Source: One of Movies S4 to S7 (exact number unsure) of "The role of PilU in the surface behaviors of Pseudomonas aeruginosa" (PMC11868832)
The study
The authors label type IV pili (TFP), the filaments whose extension and retraction drive twitching on surfaces, and track single cells to compare wild type with mutants lacking pilU, a homolog of the pilus disassembling motor gene pilT.

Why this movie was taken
It is one of four example movies of cells meeting other cells on a glass surface in a flow cell (30°C). The file's caption does not say which; the merged green look fits S4 to S7, so the strain is either wild type (WTm) or ∆pilU (∆pilUm), both carrying arabinose-induced pilA S99C. Single panel: bright-field merged with green fluorescence. Green is Alexa Fluor 488 C5-maleimide, used to label pili; cell bodies can also look green. The stated frame interval is 2 min, so 40 frames span about 78 min; no clock is printed. Scale bar 5 µm.

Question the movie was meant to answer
How do the position, orientation and movement of a cell compare before and after it contacts another cell?

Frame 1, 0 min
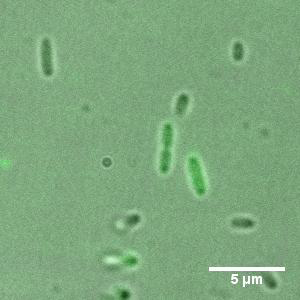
These are *Pseudomonas aeruginosa* rods settling on glass, a surface they can crawl across with type IV pili. From other work, PilB drives pilin (PilA) assembly into polar filaments, the tips attach, and PilT disassembles the filaments to pull the cell along. PilU is a second retraction motor homolog that generally works with PilT, helping most under high load. The maleimide dye binds the cysteine in PilA S99C, and retraction can return labelled pilins to the inner membrane, so a glowing body probably reflects earlier pilus cycling. The experiment asks whether meeting a neighbour changes how a cell moves and points. This strain could be wild type or ∆pilU.

The population is sparse, and most cells are still isolated. Two central rods carry label along their bodies, but no individual pilus is resolved. One is constricted at midcell, so it is in late division; the other lies about a micrometre away, not touching. A short, nearly unlabelled cell sits just beyond the dividing cell's pole, close enough for an early encounter. Most other cells are also weakly labelled, perhaps from uneven induction or little pilus activity. A few paired dark-and-bright profiles suggest cells tilted up from the glass, attached by one pole. One still frame cannot show who is moving.

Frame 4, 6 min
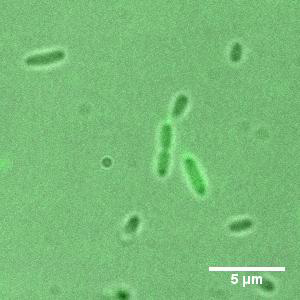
The cells are mostly turning where they sit rather than crawling. The isolated long rod swings from near-vertical to near-horizontal, partly back, then past horizontal, while its centre stays within about 0.3 µm. That suggests a loose tether near midbody, turned by thermal motion, a flagellum or intermittent pulls. Steady flow fits poorly, since its neighbours do not swing with it, and full turns between frames could be missed.

Surface attachment is still being decided. The labelled tilted cell is gone by 2 min, so it probably detached. The tilted cell beside it holds on but does not lie down: it turns about its attached pole while its footprint stays only 1.0–1.3 µm long, with the same bright spot at its other end, so one pole is probably still raised off the glass.

In the centre, the bright rod pivots gradually about its far pole, bringing its near pole roughly 0.3 µm toward the dividing cell. Pilus pulling could do this, but no filament is visible. The short cell tilts toward the dividing cell's pole, so their gap narrows without clear contact. The dividing cell lengthens slightly but has not separated. Background fluorescence also rises, so brighter bodies do not show more labelled pilin.

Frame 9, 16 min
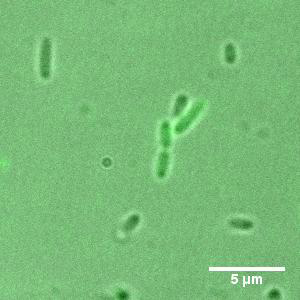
The first clear encounter comes from one abrupt relocation rather than steady crawling. The bright rod barely shifts until 12 min, then by 14 min has travelled about 4 µm and turned roughly 60°, coming to rest against the upper daughter of the dividing cell and beside the short cell. It stays there to 16 min, so contact may be holding it, though one interval cannot show that.

A faint glow off its near pole at 12 min could be labelled pili, and a similar glow marks its outer pole now. If these are the same pole, the rod led with it and trails its other end against the daughter. Pilus retraction could do this, but brief detachment and reattachment would look the same.

The dividing cell's constriction deepens by 12 min, before this contact, so division is probably finishing independently. Elsewhere, the isolated rod keeps pivoting in place before pausing. The tilted cell below the dividing pair stays propped on one pole throughout, while a different cell, at the field's edge beyond the scale bar, rears up by 8 min.

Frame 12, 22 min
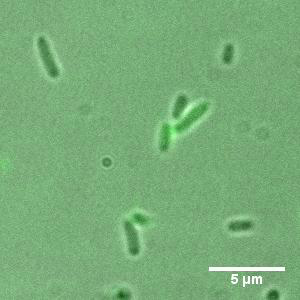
The lower daughter breaks from its sister and crawls off, probably pulled by pili at its old pole, opposite the division site. Label gathers beside that pole at 18 min, as the cell tilts at the junction but before it leaves. By 20 min it has moved about 1 µm with this pole leading, and by 22 min about 3 µm further, toward the side where the glow lay. Because the label precedes the movement and the background is fading, this is stronger evidence for pilus-driven motion than the bright rod's jump. Pulling may also have snapped the last link between the sisters, though division was nearly complete.

Its run ends against the cell that had been propped on one pole from the start and had lain flat by 18 min. The daughter was itself flat at 20 min; now touching, it lies turned and foreshortened, from about 1.7 to 1.2 µm, so it is probably tilting off the glass on contact.

The upper daughter stays with the bright rod, and label between them brightens briefly at 22 min. Tangled pili could be holding this contact, but overlapping cell glow is possible, and a weaker glow was there from first contact.

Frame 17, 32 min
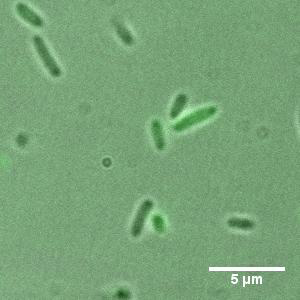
The separated daughter does not stay where it met its neighbour, and both change posture after touching. By 24 min the neighbour has reared off the glass and the daughter has gone from one of its poles to the other. By 26 min the neighbour lies flat again, turned about 35° from its earlier direction, and stays put. The daughter then rounds its pole and creeps up its flank while remaining within about a micrometre, slowing from about 1.8 µm per interval to 0.6–0.8 µm. It remains foreshortened at 0.9–1.3 µm, so it is probably attached by one pole; short pilus pulls or tethered pivoting could move it.

In the central cluster, label between the upper daughter and bright rod fades by 24 min without separating them, weakening my tangled-pili suggestion. The rod has swung outward by 26 min, and the daughter tilts away at 32 min, opening the gap.

Contacts vary: a rod beside the short cell at 28 min has left by 30 min, while another settles by the isolated rod's pole from 28 min and stays. That rod then swings less, but it has paused before. A short lone cell that had held one spot since the start turns about 80° at 24 min and has left that spot by 28 min, without touching anyone.

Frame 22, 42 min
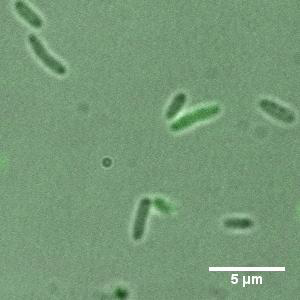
Contact proves reversible for one daughter and lasting for the other. The upper daughter stays beside the bright rod through 36 min, then is gone by 38 min. It probably left the glass, since a crawl out of view would have to cover many micrometres in one interval. The bright rod hardly moves, so it was not depending on that contact to stay put.

At 38 min a faint streak about a micrometre long extends from the rod's outer pole, resembling labelled pili. It is gone at 40 min without displacing the rod, so the pili may have retracted without gripping, broken off or left focus.

The lower daughter climbs to its neighbour's upper pole, stands almost on end at 36 min, then swings about that point with its outer end out of focus. This supports attachment by one pole.

A weakly labelled newcomer crawls toward the cluster, its leading pole advancing about 0.5–0.9 µm per interval, probably using pili too weakly labelled to see. The formerly isolated rod has lengthened by about 0.3 µm since 32 min, so it is growing. At 40–42 min it also curves smoothly by about 20° and swings, without a waist at the bend, as if one end were being pulled while the other stayed stuck.

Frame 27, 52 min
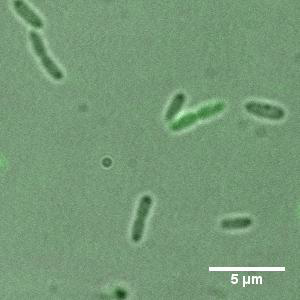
The cells that stay put keep growing and are now preparing to divide. The bright rod lengthens by about 0.4 µm, mostly at its free end, while its other pole stays beside the short cell. A midcell waist appears by 46–48 min and deepens by 52 min, presumably as FtsZ-directed septal wall synthesis pulls the envelope inward. Both future daughters retain label, so each should inherit labelled pilin. The formerly isolated rod straightens from about 20° of curvature to about 10° by 44 min, so its bow was a temporary, elastic bend rather than fixed growth; it then begins to constrict.

The lower daughter's long contact ends. It lies flatter at 44 min, a faint glow extends past its neighbour's upper pole at 46 min, and by 48 min it has vanished, probably off the glass. The glow could be pili, but its role in the departure is unclear. The neighbour stays and lengthens.

The newcomer advances about 1 µm between 44 and 48 min, then stalls and turns, still about 1.6 µm short of the bright rod, so contact did not stop it.

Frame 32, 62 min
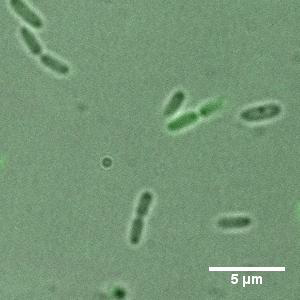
Division now dominates, with three rods pinching toward separation while contacts change little. In the bright rod, the waist deepens steadily until a narrow gap marks it at 62 min, so septation is nearly finished. Envelope-splitting enzymes would then part the daughters, though they still lie end to end. The formerly isolated rod folds at its constriction, its bend doubling from about 14° to 28°. Unlike its earlier smooth bow, which had largely straightened, this is a sharp hinge at the division site. Growth against adhesions, or pili pulling the daughters unevenly, could bend this weak joint. The lower rod also gains a distinct waist.

The bright rod's outer daughter seems to be losing its grip. Glow extends beyond its old pole at 58–60 min, then that end blurs at 62 min, as if lifted off the glass. The glow may therefore be raised cell body rather than pili. Its sister stays flat beside the short cell.

The newcomer rocks in place without touching the bright rod, suggesting tethering rather than productive twitching.

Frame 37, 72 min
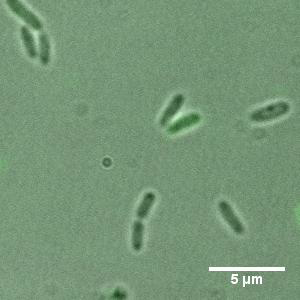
Division now creates new contacts and dissolves old ones. The bright rod's outer daughter, already lifting at 62 min, is gone by 64 min, so it probably detached into the fluid. Its sister stays beside the short cell, so its hold on the glass did not depend on that daughter. Label appears briefly at this sister's old pole at 68 min, perhaps pili, but no movement follows.

The hinged rod's daughters part by 68 min. One swings sharply with an end off the glass, returns flat by 70 min, and by 72 min they lie side by side, still splayed by about 20°. A final envelope link or pili could have folded them together, but two-minute sampling also allows release and reattachment. The lower rod's constriction deepens and bends, though its daughters remain end to end.

The newcomer rocks and ends about 0.7 µm farther from the bright cell. The cell near the scale bar lifts one pole at 66 min, swings about 30° one way by 68 min, then about 75° back by 72 min without a neighbour, so reorientation does not require contact.

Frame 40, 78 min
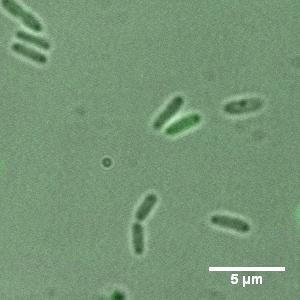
The newcomer, after long rocking in place, resumes translocation. Its pole nearest the bright cell leads by about 1.2 µm at 74–76 min and 1 µm by 78 min, while its trailing end blurs off the glass at 76 min. Pili pulling at the front could produce this, but no filament is visible. It remains about 1.8 µm short of contact, so touch did not start the run; it is entering space the bright rod's lost daughter once occupied.

Contact does not freeze cells either. The paired daughters close their splay and lie parallel, flank to flank, by 74 min, having turned roughly 50–70°, then hold that direction. This supports attachment to each other or shared crowding, though not specifically pili. The labelled rod beside them, present since 28 min, now shows a waist and is dividing too. The short cell lifts its inner pole at 74 min, then lies flat again about 20° from parallel with the bright cell, which barely moves. The lower rod's daughters flex at their junction without parting.

The lone cell near the scale bar swings one way, then well back, so reorientation alone cannot be credited to contact. Nothing here distinguishes wild type from ∆pilU.

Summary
*P. aeruginosa* rods alternate between holding to glass, pivoting on a tether, standing on one pole, crawling and leaving the surface, while growth keeps making new neighbours. Type IV pili probably power the crawling, but no single filament was clearly resolved; label marks mostly cell bodies, with brief glows at poles. Cells mostly pivoted at first (0–6 min). The bright rod relocated about 4 µm against a dividing cell at 12–14 min and stayed. At 18–22 min the lower daughter of that dividing cell broke away, label gathering beside its leading pole before it moved: the best evidence for pilus pulling. It tilted up on meeting a neighbour, lingered around it until about 46 min and was gone by 48 min; its sister was gone by 38 min. From 46 min, division dominated: the bright rod's outer daughter was gone by 64 min, probably into the fluid, while the inner one stayed. The formerly isolated rod's daughters parted by 68 min and lay flank to flank by 74 min. A newcomer crawled, rocked in place, then advanced again at 74–78 min without touching the bright cell.

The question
Partly answered. After contact, cells usually stayed near their partner but turned or stood up, matching the paper's two categories, touch-turn and touch-upright. The bright rod barely shifted until 12 min, jumped about 4 µm and turned about 60° by 14 min, then held its place while swinging a further 25° or so between 16 and 42 min. The lower daughter moved about 1, then 3 µm per interval (18–22 min) lying flat. On contact its footprint shortened from about 1.7 to 0.9–1.3 µm, and it stood almost on end at 24 and 36 min; it circled its neighbour, slowing to 0.6–0.8 µm per interval by 32 min. The neighbour also reared at 24 min and lay down turned about 35°. Contact need not be the cause: that neighbour was already tilted alone from 0 to 16 min, the newcomer stalled without touching (48 min) and the lone cell near the scale bar turned alone (66–78 min). With few encounters, two-minute sampling and no comparison strain, the movie cannot show a PilU effect or identify its strain.

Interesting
1. The newcomer stayed about 2.7 µm long from 42 to 78 min, while the short cell grew from about 2.0 to 2.9 µm. It is wider than its neighbours and shows dark internal spots from about 44 min on. It may be growth-arrested yet motile, with storage granules or condensed contents. The lack of growth is fairly sure; the cause is a guess. Test with DNA, polyphosphate and membrane-integrity dyes.

2. Sisters differed in surface retention: the bright rod's outer daughter left while the inner stayed. In other work, *P. aeruginosa* division can partition c-di-GMP unequally (PMC3861689), which could do this, but so could chance or weaker adhesion. Low confidence. Test with a c-di-GMP reporter across many divisions, scoring pole age.

3. One sister pair folded flank to flank (68–74 min), while another stayed hinged end to end (78 min). A lingering envelope link, adhesion or pili may set colony shape. The folding is clear, the mechanism unknown. Test with faster imaging, a membrane dye and a *pilA* deletion.

